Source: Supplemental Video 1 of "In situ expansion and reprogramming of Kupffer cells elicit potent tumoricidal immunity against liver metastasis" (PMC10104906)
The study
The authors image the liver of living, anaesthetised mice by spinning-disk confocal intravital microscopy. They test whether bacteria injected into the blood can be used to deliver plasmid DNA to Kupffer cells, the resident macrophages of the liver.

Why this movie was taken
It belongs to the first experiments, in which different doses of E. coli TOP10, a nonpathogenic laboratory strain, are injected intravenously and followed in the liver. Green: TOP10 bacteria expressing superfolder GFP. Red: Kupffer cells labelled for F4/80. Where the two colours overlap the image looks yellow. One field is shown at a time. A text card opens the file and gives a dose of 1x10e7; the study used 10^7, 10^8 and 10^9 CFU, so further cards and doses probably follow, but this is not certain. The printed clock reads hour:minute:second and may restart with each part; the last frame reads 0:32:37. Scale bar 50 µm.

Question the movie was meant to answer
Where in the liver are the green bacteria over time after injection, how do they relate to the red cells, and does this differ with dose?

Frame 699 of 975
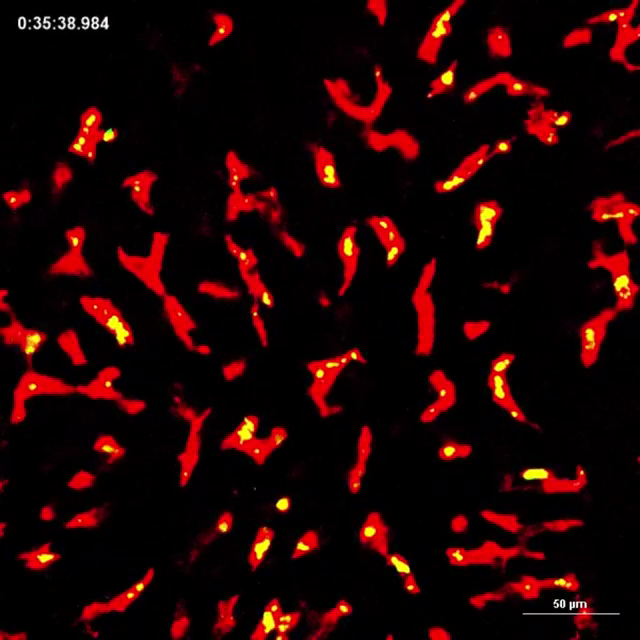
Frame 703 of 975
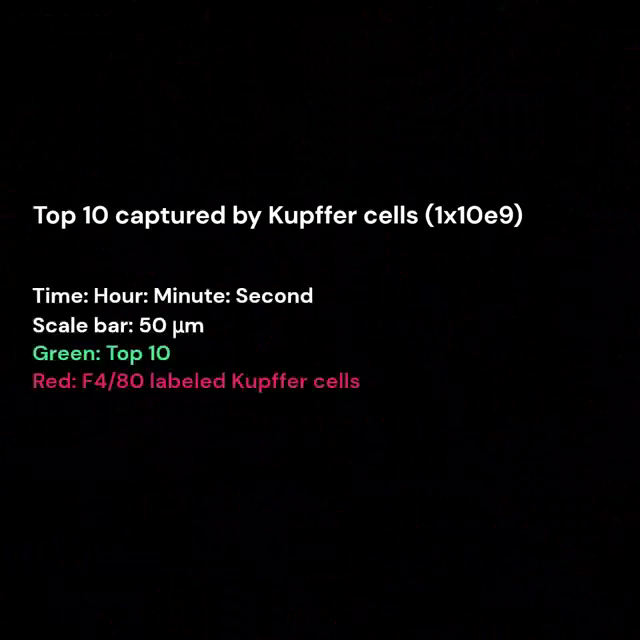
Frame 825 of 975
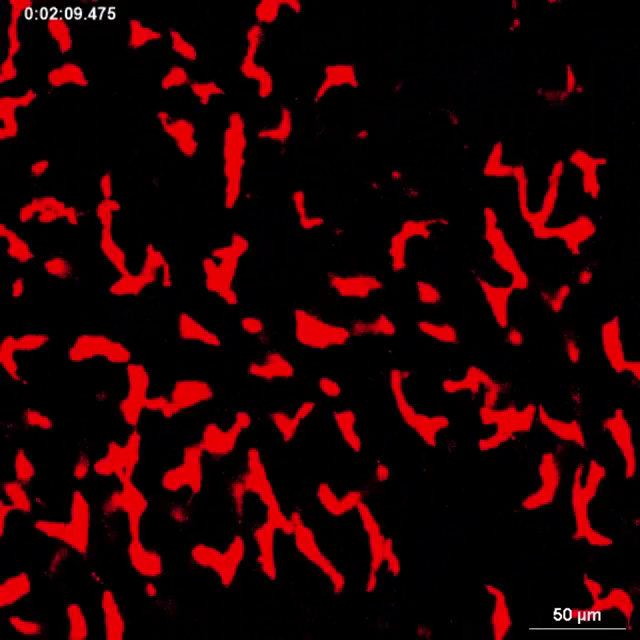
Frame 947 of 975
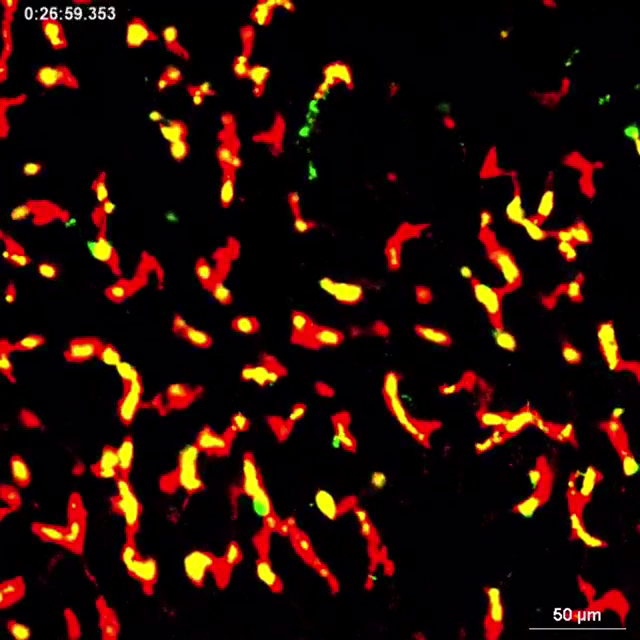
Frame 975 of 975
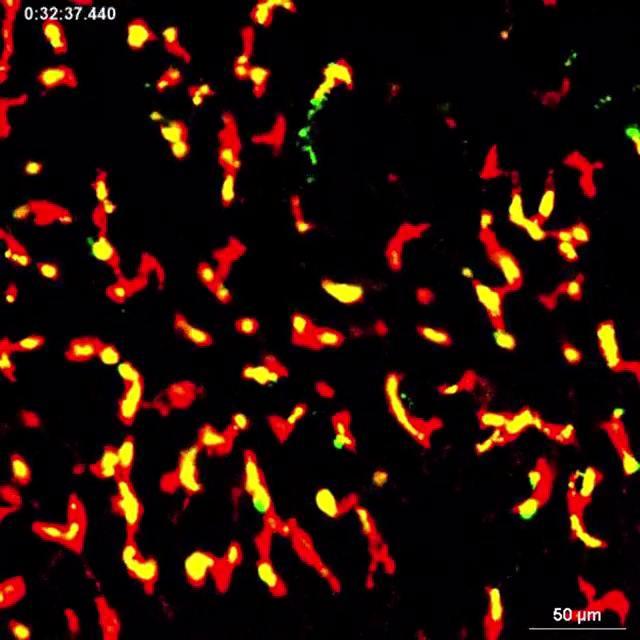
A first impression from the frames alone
Smooth, cell-sized sfGFP bodies with little or no F4/80 persist on or near loaded macrophages. Seen: the lower end of one elongated macrophage carries a rounded body, about 8 µm by the scale bar, that overlaps F4/80 at 15:20 but shows sfGFP with little F4/80 from 21:14 to 32:37. Another large F4/80-poor body stays at the right edge from 9:27 to the end, and a bulb on an upper-left macrophage keeps an F4/80-poor edge. They are smoother and rounder than the ropes. Inference: these could be recruited neutrophils or monocytes full of bacteria, a dying or extruded macrophage portion, or bacterial clumps. A change from overlapping to F4/80-poor at one site could also mean local loss of F4/80 from an overfilled cell. The notes treat such material only as overflow.

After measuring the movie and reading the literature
One bacteria-packed macrophage bulge appears to lose label
In one liver macrophage packed with bacteria, a bulge rounded up and its outer half stopped showing the macrophage label, but a shift in imaging depth could produce this, and the two other "unlabelled" bodies behaved differently.

The test that would decide the main claim, a z-stack with a membrane dye, cannot be run on this single-plane, colour-saturated movie, and the depth controls that could be run came out partly against it.

At the highest dose of E. coli, liver macrophages fill with bacteria within minutes. The first reader saw smooth green bodies with little macrophage label (F4/80). Measured separately, the three named bodies do three different things.

One, a bulb on an elongated macrophage, is not a newcomer. At 9:27 the cell holds three lumps, all overlapping F4/80; over about seven minutes they become one smooth bulb 8-10 µm wide. From about 14 min its outer side turns from yellow to green. The F4/80 edge, which had moved outward as the cell loaded, returned to its starting place while the bacteria stayed, leaving a 3-4.5 µm strip without measurable label. Overlap fell from 421 to 288 px while total green fell about 10%. It was the only region of 12 px or more in the field where covered bacteria became uncovered: one event.

The second, at the right edge, does the reverse. It arrives packed at a site without visible F4/80 and is then gradually overlapped by it, as expected of a lodged clump being wrapped. The third, at upper left, remains covered apart from a changing fringe.

Is the withdrawal real? Against: a side branch, the whole-field red area and the lower limbs of the same cell all shifted near frame 861, when the label was widest, and returned by 933, when it had withdrawn. The label edge correlates with branch brightness (r = 0.58), and the strip shrinks again by the end. For: frame-to-frame changes do not follow the branch (r = -0.20), the edge stays withdrawn at frame 937 when the branch is dim, and no other site behaves so. I put a real withdrawal at about 40% and a plane or shape shift at about 45%. The cause is untested either way.

Neutrophil takeover is unlikely: the bulb forms in place, and the authors find almost no bacteria in Ly6G-positive cells, though Ly6G was not stained here. Monocytes and cell death are untested.

Small persistent green-only bodies also occur in the one other movie opened, ClearColi, but not in the 10^7 or 10^8 parts. The nearest known result is the source paper's Fig 1D, with clumps becoming covered and one dim TIM4- and Ly6G-negative body on a loaded macrophage. What is left as new is one unverified event.

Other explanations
Imaging-plane or whole-cell shape shift (about 45% for the bulb). For: side-branch brightness, whole-field red area and the area of the same cell's lower limbs all leave their starting values near frame 861, when the F4/80 edge is widest, and return by 933, when it is back at its pre-load place; edge-branch r = 0.58. Against: time is the stronger regression term (0.73 against 0.25); frame-to-frame r = -0.20; no second site shows the change.

Neutrophil or monocyte full of bacteria (about 5% bulb, 10% right-edge body). Against: the bulb forms in place; the right-edge body arrives already packed; the paper scores almost no bacteria in Ly6G+ cells. Ly6G was not stained in this movie and I found no monocyte stain: untested here.

Dying or pinched-off KC fragment (about 10%). For: rounding with lost label. Against: stays attached about 18 min, no sfGFP spread, strip shrinks again. No viability dye: untested.

Bleaching or general F4/80 loss (under 3%). Against: whole-field red area ends near its start (47,936 at 825; 47,209 at 969).

Colour misregistration (under 3%). Against: after drift correction only one site is affected.

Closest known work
Nearest opened: PMC10104906 (source): same capture, clumps at KC edges becoming covered, and an uncommented TIM4-Ly6G- body on a KC. Left as new: only the one apparent withdrawal of F4/80 from a bulb, not verified.

PMC4389265 (opened): intravital MRSA with F4/80-labelled KCs; green turns yellow within minutes; neutrophils cannot directly catch circulating bacteria; platelets encapsulate caught bacteria before neutrophils arrive; two KCs take up Sytox at 4 h. Same early sequence; no F4/80-poor bulge in the passages read.

PMC13722319 (opened, review): KC capture under flow and neutrophil recruitment; no bulging or label retraction in the passages read.

Abstract only: PMC2535564, phagosome fusion gathers yeast in macrophage-like cells, similar to lumps merging; PMC4778410, finite macrophage killing capacity at large inocula; PMC9671901, KC death from hemozoin.

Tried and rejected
One class of body: rejected, 1 loses overlap, 1 gains it, 1 hardly changes. General phenomenon of overfilled cells: rejected, 1 site of 12 px or more. Bleaching: rejected, red area recovers. Focus or shape shift: tested and NOT rejected; side branch, whole-field red area and the same cell's lower limbs change in step with the edge. Persistent bodies at lower doses: none, with a detector that finds the known ones at 10^9; three of its five hits there are pieces of the bacterial rope near (305-313,106-172). Searches on KC overload, bulging, label loss, early death and neutrophil uptake found no direct description; they cover titles and abstracts of open papers only.

